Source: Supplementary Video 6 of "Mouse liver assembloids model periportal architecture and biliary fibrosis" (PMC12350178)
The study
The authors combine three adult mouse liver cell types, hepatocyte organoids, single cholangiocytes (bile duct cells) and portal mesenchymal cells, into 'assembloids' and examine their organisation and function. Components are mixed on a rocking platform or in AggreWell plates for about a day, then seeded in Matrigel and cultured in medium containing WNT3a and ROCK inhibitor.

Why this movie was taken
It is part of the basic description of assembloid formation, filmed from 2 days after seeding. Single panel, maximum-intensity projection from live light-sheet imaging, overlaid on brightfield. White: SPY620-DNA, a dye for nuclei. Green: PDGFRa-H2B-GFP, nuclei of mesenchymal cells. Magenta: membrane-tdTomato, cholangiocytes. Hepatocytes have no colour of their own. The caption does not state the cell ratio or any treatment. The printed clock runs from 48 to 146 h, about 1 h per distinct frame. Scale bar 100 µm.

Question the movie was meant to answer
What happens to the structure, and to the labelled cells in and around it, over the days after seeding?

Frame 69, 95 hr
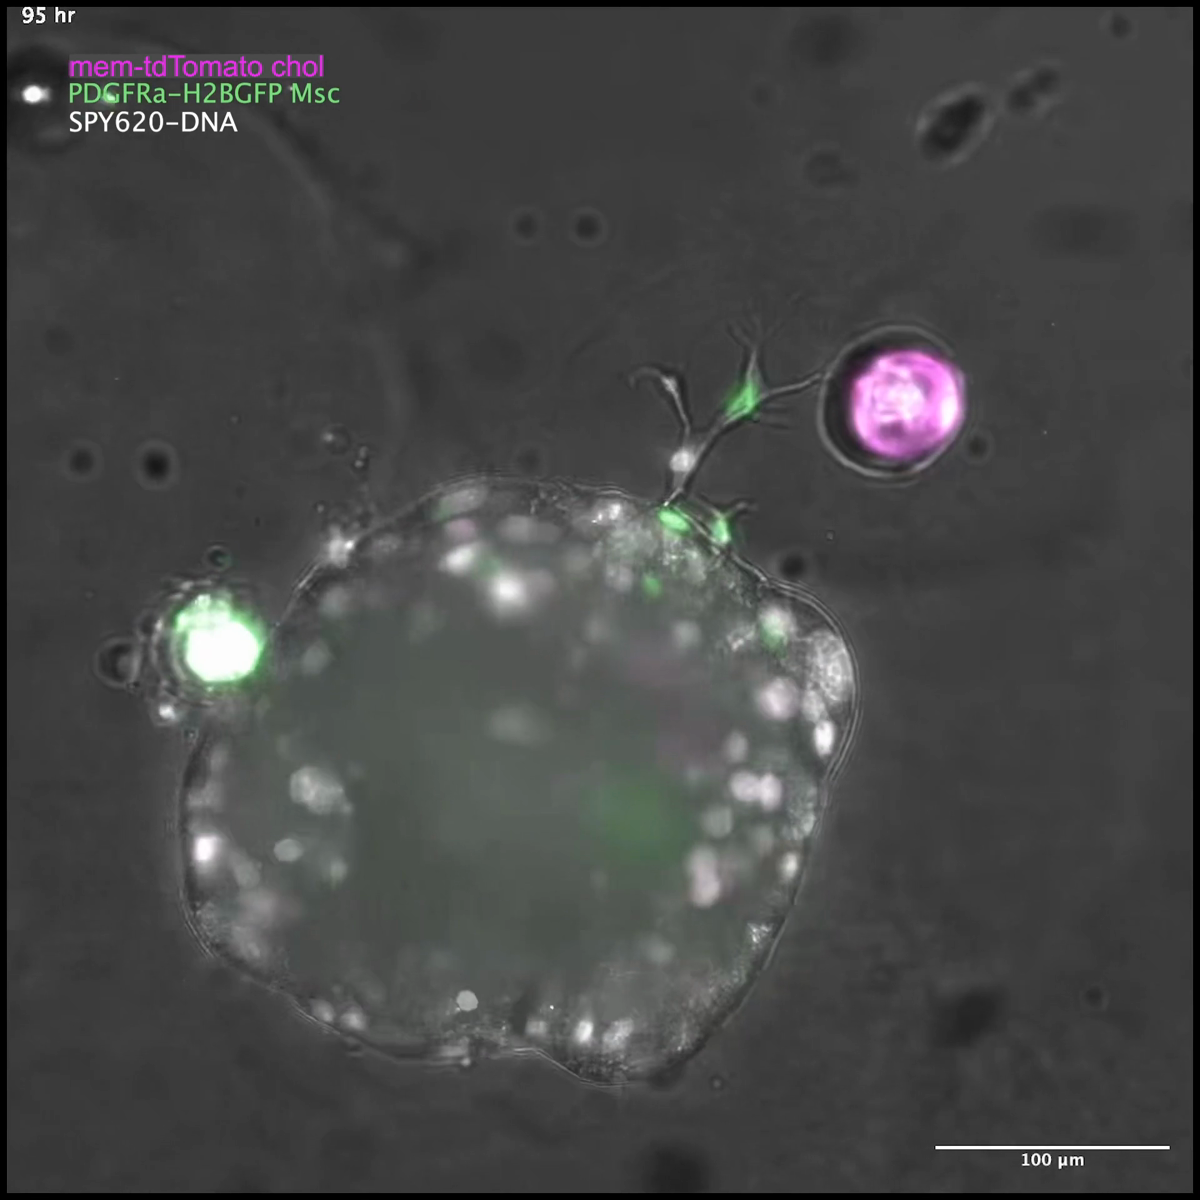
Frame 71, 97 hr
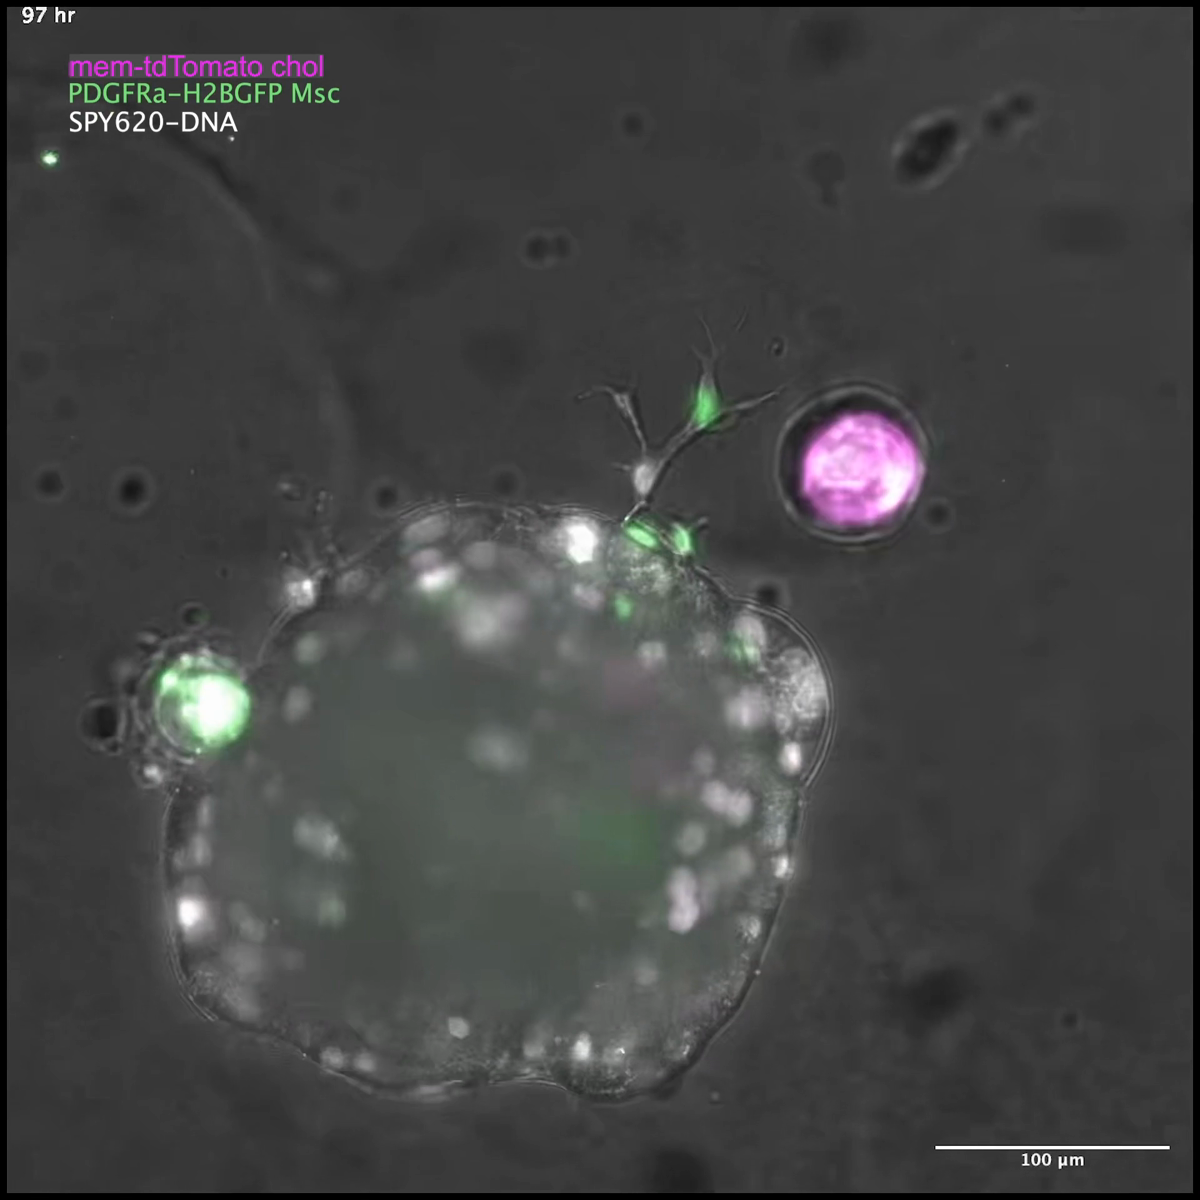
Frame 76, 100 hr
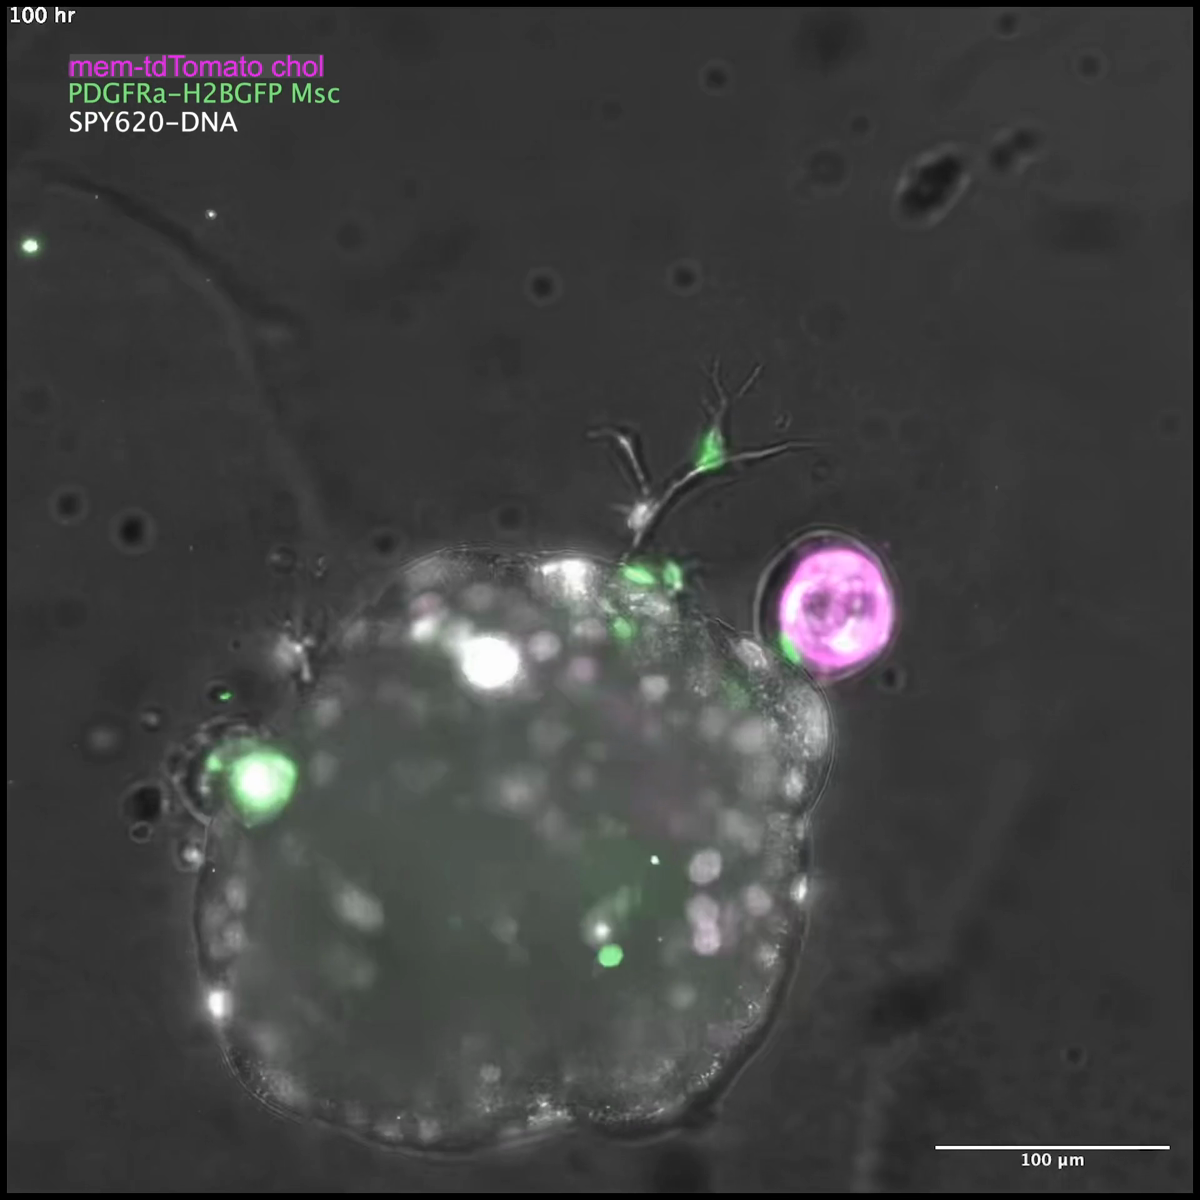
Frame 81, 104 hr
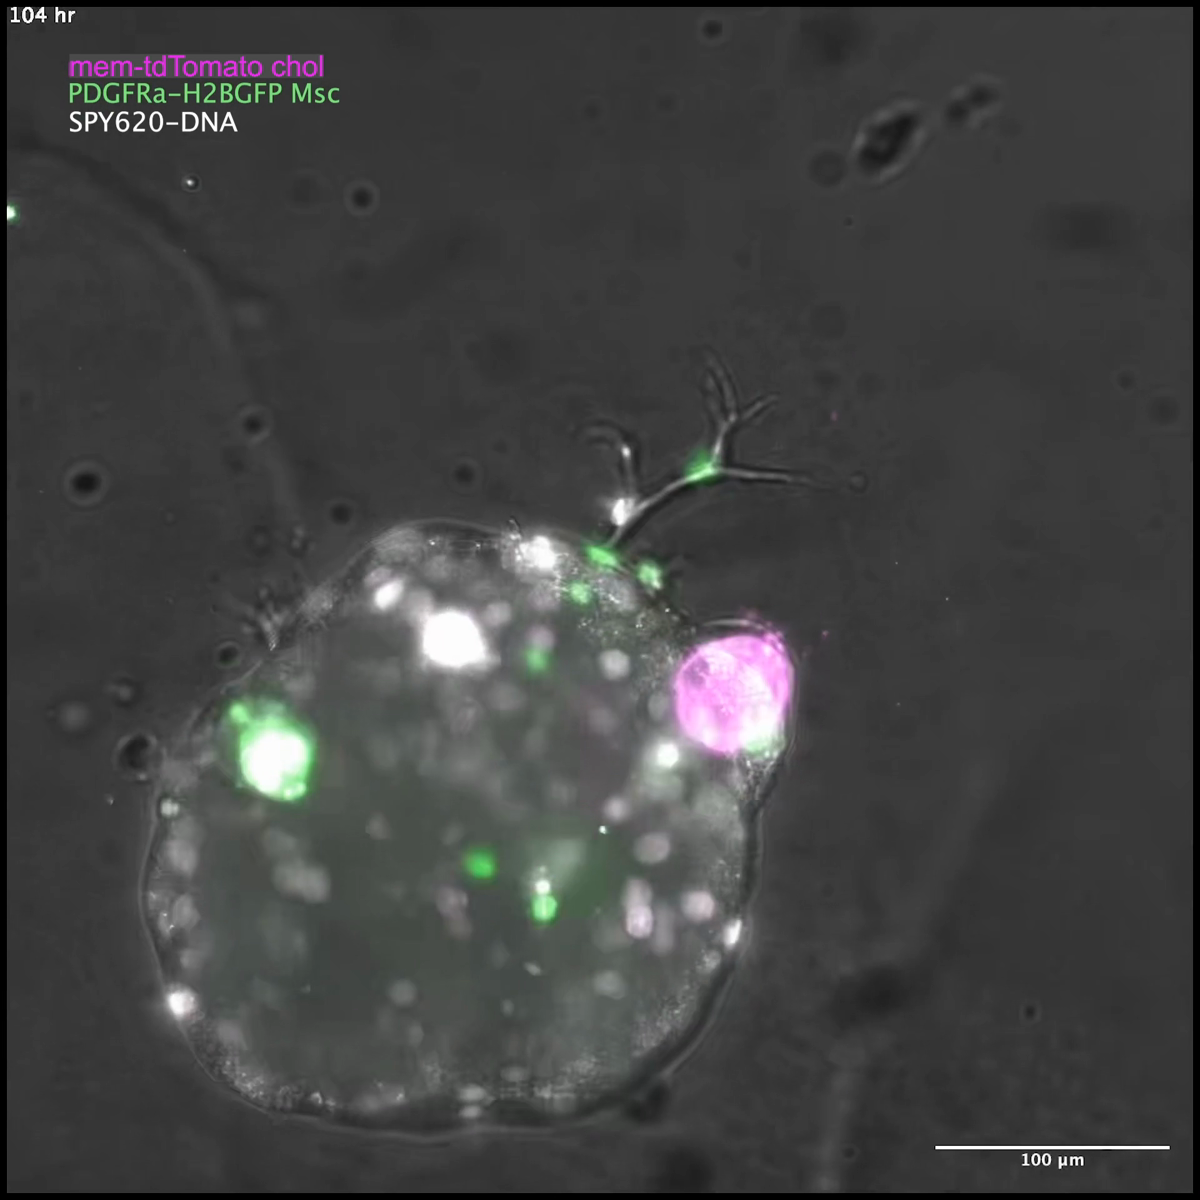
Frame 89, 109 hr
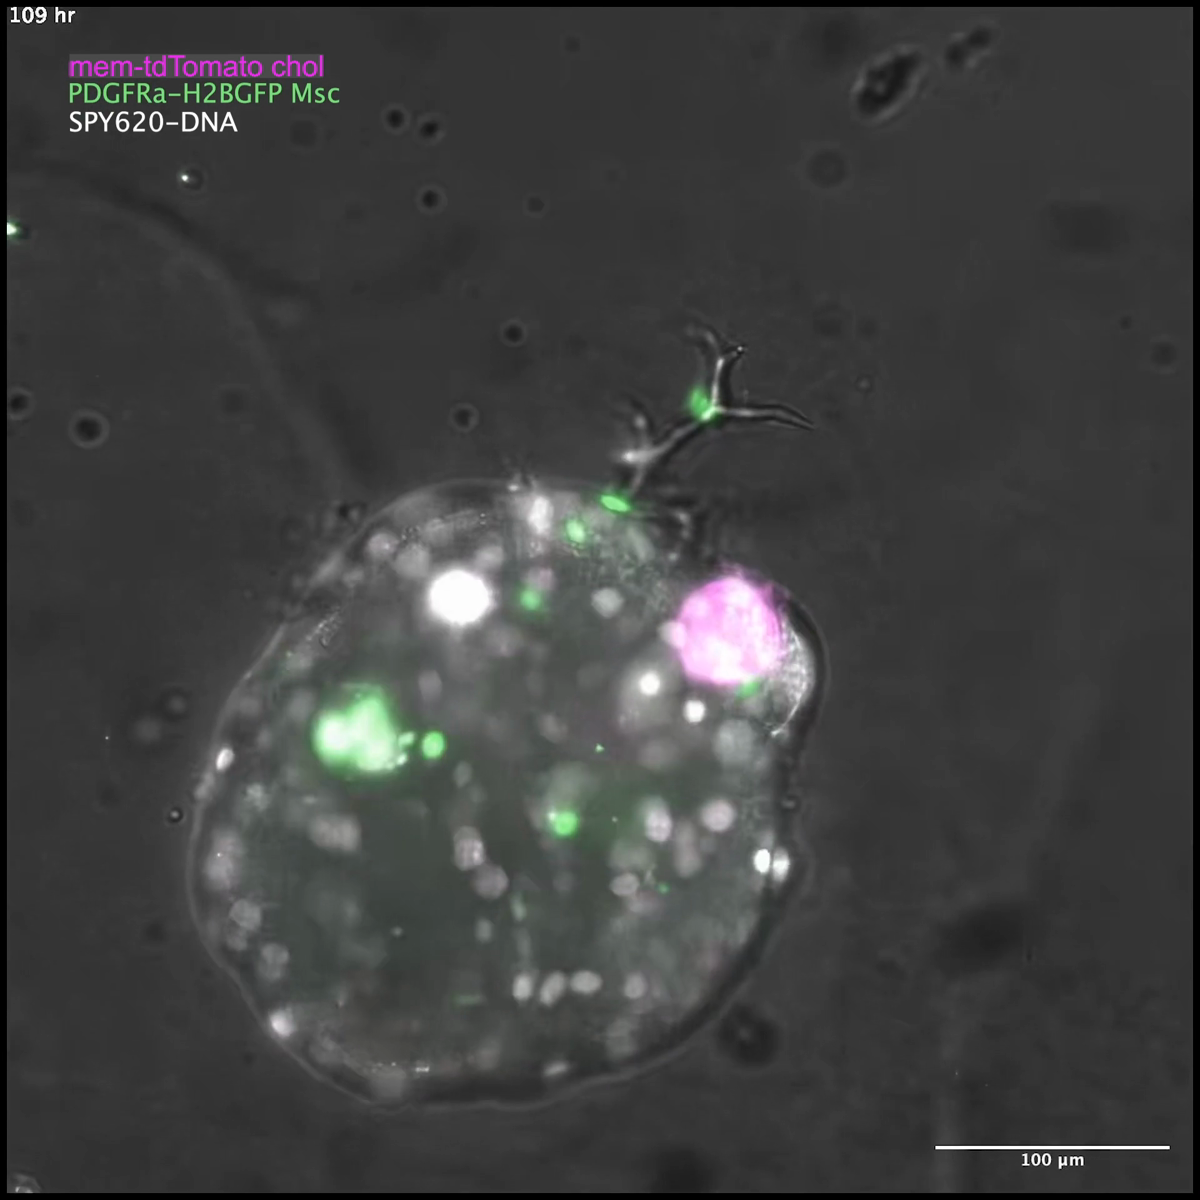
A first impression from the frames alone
Satellite cholangiocytes stay free for two days, then are captured abruptly without being reeled in. Seen: the satellite stays free until about 96 h, then travels at roughly 15 µm per hour (from notes) to the flank and docks. The mesenchymal process stays extended and the satellite passes beneath its arms. A nearby particle moves with the satellite. Inference: capture is carried by the matrix, through tension from the assembloid, local softening or settling, not by the visible bridge. The sudden onset suggests a threshold event such as local gel yielding or proteolysis.

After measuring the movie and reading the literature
A waiting bile-duct cyst suddenly joins the assembloid
In one film, a small cyst of bile duct cells, with a support-cell signal on it, sat beside a mouse liver assembloid for two days, then in about six hours moved to its side and joined it; the visible support-cell arm did not pull it in, but what did move it was not tested and cannot be read from this film.

The cause of the capture is untested: it needs depth tracking and gel beads, which this film lacks. What follows is one event, in one of three assembloid films.

The movement itself is real in projection. For two days a cholangiocyte cyst lay beside the assembloid, its centre 73-96 µm from the outline. At 96-97 h it set off, covered about 104 µm in six hours, and met the hepatocyte flank at 100-101 h. These figures are relative to sharp background spots, because the movie frame itself is shifted and reverses direction at frame 76; the spots may be dust on the camera path, so they do not report gel motion.

The visible mesenchymal arm did not reel the cyst in. From 87 to 96 h arm tip and cyst kept a constant separation; then the cyst left while the tip stayed extended. By eye the arm touched the cyst before departure and not after. That losing contact released the cyst is speculation.

The satellite is not purely cholangiocyte. A PDGFRa-GFP signal sits on it at 48-56 h, is not detected at 57-98 h, and is present from 99 h on the side that meets the flank. Whether it is the same cell is inferred, and bright magenta could hide it in between. The paper notes that assembloids containing mesenchyme could also aggregate after seeding.

The capture overlaps a depth change: central nuclei, nearly absent at 91-98 h, return from 99 h, and a cluster on the opposite side moves inward. I therefore favour docking during a shared three-dimensional shift, but only at about 0.45. Two measurements speak against it. The nuclei return about two hours after the cyst leaves, and the cyst's fluorescent area stays steady during capture, although it had shrunk earlier, at 62-67 h. Gel traction and active migration remain open. A gel-yielding threshold is possible; the single co-moving particle, not tracked, cannot test it.

Contact is probably genuine: the cyst stays with the assembloid and later opens and deforms within it.

It did not repeat. In Video 7 a similar cyst remains free throughout. In Video 15 a satellite approaches early and gradually.

The paper already shows this capture in Extended Data Fig. 7d and captions it as recruitment after formation, without kinetics or mechanism in the passages read. Migration at 10-20 µm/h and fusion in Matrigel are known for chicken intestinal organoids (PMC6514079). What is left as new is modest: the long wait, the abrupt onset and independence from the visible arm.

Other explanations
(1) Gel-borne traction by the assembloid and its mesenchyme, with yielding or proteolysis (the reader's idea): about 0.25, untested. For: inward convergence of two bodies; a gel fibre also shifts (weak: aperture problem). Against: no usable far-field gel markers; Video 7 shows no pull on a similar cyst. (2) Active migration of the satellite or of mesenchyme on it: about 0.2, untested. For: motion starts before the depth change; GFP at the contact side from 99 h; speed within published organoid migration (10-20 µm/h, PMC6514079). Against: GFP not detected at 57-98 h; the opposite cluster moves too. (3) Reeling in by the visible arm: below 0.03; the tip stays extended and uncouples at 97 h. A release version (the arm steadied the cyst until contact was lost) fits the timing, n = 1. (4) Projection only, the satellite passing above or below without contact: about 0.05; against it, lasting association and late deformation.

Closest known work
Nearest opened: PMC6514079 (passages): chicken intestinal organoids in Matrigel, about one in ten migrating at 10-20 µm/h, with rotation and fusion on collision; ROCK inhibitor did not fully abolish migration but prevented fusion. Same: speed, fusion in Matrigel. Differs: mouse liver, mixed cell types, long wait, and joining in medium said to contain ROCK inhibitor. PMC12350178 (source; opened): shows the same capture and says late aggregation occurs in assembloids containing mesenchyme; no kinetics or mechanism in the passages read. PMC12893922 (opened, passages): human periportal assembloids assembled in low-adhesion wells; no late capture in the passages seen. PMC8577825 (abstract only): mesenchyme-ductal contacts control proliferation, not transport. PMC7612859 (abstract only): Matrigel behaves largely linearly over a wide range of strains; relevant to, but no test of, the yielding idea. Left as new: the two-day wait, the abrupt onset and independence from the visible arm, in one event.

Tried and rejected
Whole-background phase correlation to remove drift: failed, locked to zero shift by the mask edge; replaced by tracking dark spots. Outline distance after 96 h: invalid, the mask merges with the satellite; some Video 7 frames segmented wrongly (negative distances) and were ignored. Lower-right smudge as a gel marker: jittery. Duplicated frames: present but harmless. Videos 6 and 7 being the same film: rejected. A depth shift as the trigger of the onset: not supported, since central nuclei return only from 99 h, after the satellite left. Literature searches for long-range matrix-borne attraction and organoid settling gave no close match.

